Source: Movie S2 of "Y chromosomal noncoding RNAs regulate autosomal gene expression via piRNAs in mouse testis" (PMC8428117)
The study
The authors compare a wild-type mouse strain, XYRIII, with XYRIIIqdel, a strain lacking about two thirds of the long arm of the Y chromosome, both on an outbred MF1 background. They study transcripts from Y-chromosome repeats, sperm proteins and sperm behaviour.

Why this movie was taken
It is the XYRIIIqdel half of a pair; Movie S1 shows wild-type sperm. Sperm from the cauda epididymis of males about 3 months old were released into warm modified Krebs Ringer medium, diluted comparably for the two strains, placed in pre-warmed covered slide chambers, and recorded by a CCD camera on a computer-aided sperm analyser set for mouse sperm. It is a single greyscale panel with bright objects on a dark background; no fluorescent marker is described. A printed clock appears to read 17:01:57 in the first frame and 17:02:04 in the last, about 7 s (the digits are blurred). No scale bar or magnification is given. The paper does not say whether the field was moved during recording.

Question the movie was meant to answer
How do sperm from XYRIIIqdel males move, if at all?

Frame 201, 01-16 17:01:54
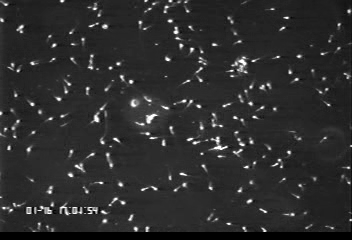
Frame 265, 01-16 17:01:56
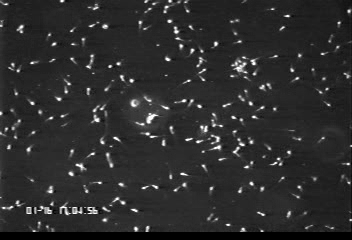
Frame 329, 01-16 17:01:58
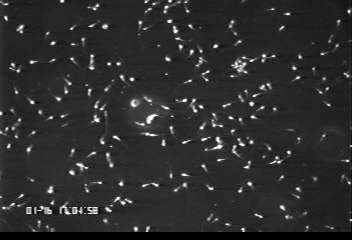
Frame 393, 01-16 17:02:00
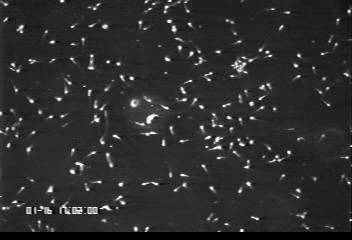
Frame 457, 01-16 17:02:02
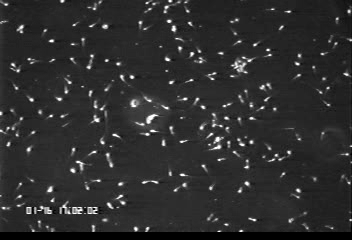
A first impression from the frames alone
The sperm group churns, loses active cells, then freezes. Seen: from about 158 to 287 the group keeps changing shape and brightness, especially on its right side. Around 244-302 one bright rounded cell emerges at the right and another leaves the lower edge. From about 302 to the end the group looks almost the same in every panel. Inference: one or two active members probably drove all the agitation while the rest were passive cargo, so apparent movement inside a group overcounts beating cells. The two departures fall within about a second or so, so one may have loosened the other.

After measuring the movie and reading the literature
Passing sperm make a still clump look active
One clump of sperm seems to churn, shed two cells and freeze, but its resting heads keep their places: moving cells cross it, at least two of the three came in from outside, and one of those came to rest there.

Limits first. This is one clump, in one movie, with three moving cells. Whether the resting cells are dead, or beat weakly, cannot be tested: there is no dye and flagella are barely resolved. The wild-type movie gave no comparable clump, so nothing can be said about genotype.

The reader saw a group churn, release two cells and freeze, and proposed that active members had shaken passive ones. The timing holds. Change in the group is high from about frame 156 and falls to its floor by about 296. Two cells leave at about 250-270, one on the right and one below. Afterwards the group is about as quiet as the quieter isolated heads in the field. Drift and the focus blur at 111-123 do not account for this.

The membership does not hold as written. Of eleven late head positions, one is a newcomer and one lies outside the clump. The other nine were all in place by 126-160, eight at exactly the same pixel as early as 76-100. Four outer heads stay put in all, or all but one, of 18 time windows. The changing light comes from three movers whose paths run across the clump. B slides in from the left and comes to rest by about 300. C comes in from the right, and a dim streak then goes down through the clump and out below. A creeps along the top and leaves on the right. B and C were seen to arrive; A was already touching the edge when the view settled, so its origin is unknown.

Some measurements go against a simple reading. A faint inner peak at (241,70) is no longer detected late; its brightness is largely kept (189 to 175) but a neighbouring pixel dims from 174 to 134. A small inner change, or one lost head that was never resolved, remains possible. A and C merge in the image at about 200-208. Both quicken at about 246-256, which would fit a link between the exits but is a single coincidence.

The best explanation is superposition of movers on a clump of resting heads, at about 88%. The reader's practical warning survives in narrower form: at this clump, apparent churning overstates how many cells move. No mechanical effect on the resting cells, and no loosening of one mover by another, was shown.

The paper says that most of these sperm stall in place; passages read do not discuss groups, and the figures opened show no motility data. Errors from overlapping sperm are already recognised, while agglutinated bovine sperm can stay motile. What is left as new is this one example, and an untested hint from B that resting clumps may hold slow arrivals.

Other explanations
1. At least one mover was an active member that broke free (about 12%). For: A touches the edge at frame 76; the (241,70) feature weakens; A and C merge, so an inner head might have been exchanged for C. Against: A moves steadily inward from the edge, C is followed in from outside, nine of nine comparable heads remain.
2. One departure helped the other (about 7%). For: A and C overlap at about 200-208 and both quicken at about 246-256. Against: both were already under way on different courses and left on different sides. One pair; not testable.
3. Focus, field movement or compression (about 2%). Against: blur is at 111-123, drift under 0.2 px, control areas flat.
4. Members beating, then stopping (about 3%). Against: no position change; but weak tail beating is not excluded by the resolution.
5. B was held by sticky heads (about 30% as the reason for B's stop). For: it rests among them with jitter 0.06-0.07 px, member 0.04-0.06. Against: it was already slow (about 0.1 px/frame); stalling or sticking to the glass looks the same.

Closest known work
Nearest: PMC6882231 (passages opened). Same: it states that overlapping sperm in dense samples degrade CASA accuracy, and uses frame differencing for motile cells. Differs: human semen, no example of movers over a resting clump. Left as new: only this single example, in one Yq-deleted mouse sample.
PMC7463926 (passages opened): bovine head-to-head agglutination, members stay motile longer than free sperm; cites hamster clumps breaking apart on hyperactivation. Differs: here resting heads stay fixed.
PMC6839398 (passages opened): X- and Y-bearing sperm of XYRIIIqdel males differ in motility; grouping not in the passages read.
PMC9546881 (passages opened): simulated CASA images with immotile cells; no clumps in the passages read.
PMC8490572 (abstract opening only): agglutination misleads flow cytometry of stallion sperm.

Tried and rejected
Lag-1 differences hardly separate active from quiet periods; 7-frame means at lag 12 do. Masking movers left only about 30% of the core and was uninformative. A late-frame template made false dark blobs, so an 8th-percentile background was used. The first backward track of C jumped onto A at 214; a tighter track and a forward track bridged all but about 200-208. Core correlation with frame 420 rises from 0.56-0.80 before 250 to 0.95 after 300; this goes the reader's way at face value, but movers, B's arrival and focus all enter into it. The check of every head by window could not follow inner heads under movers.

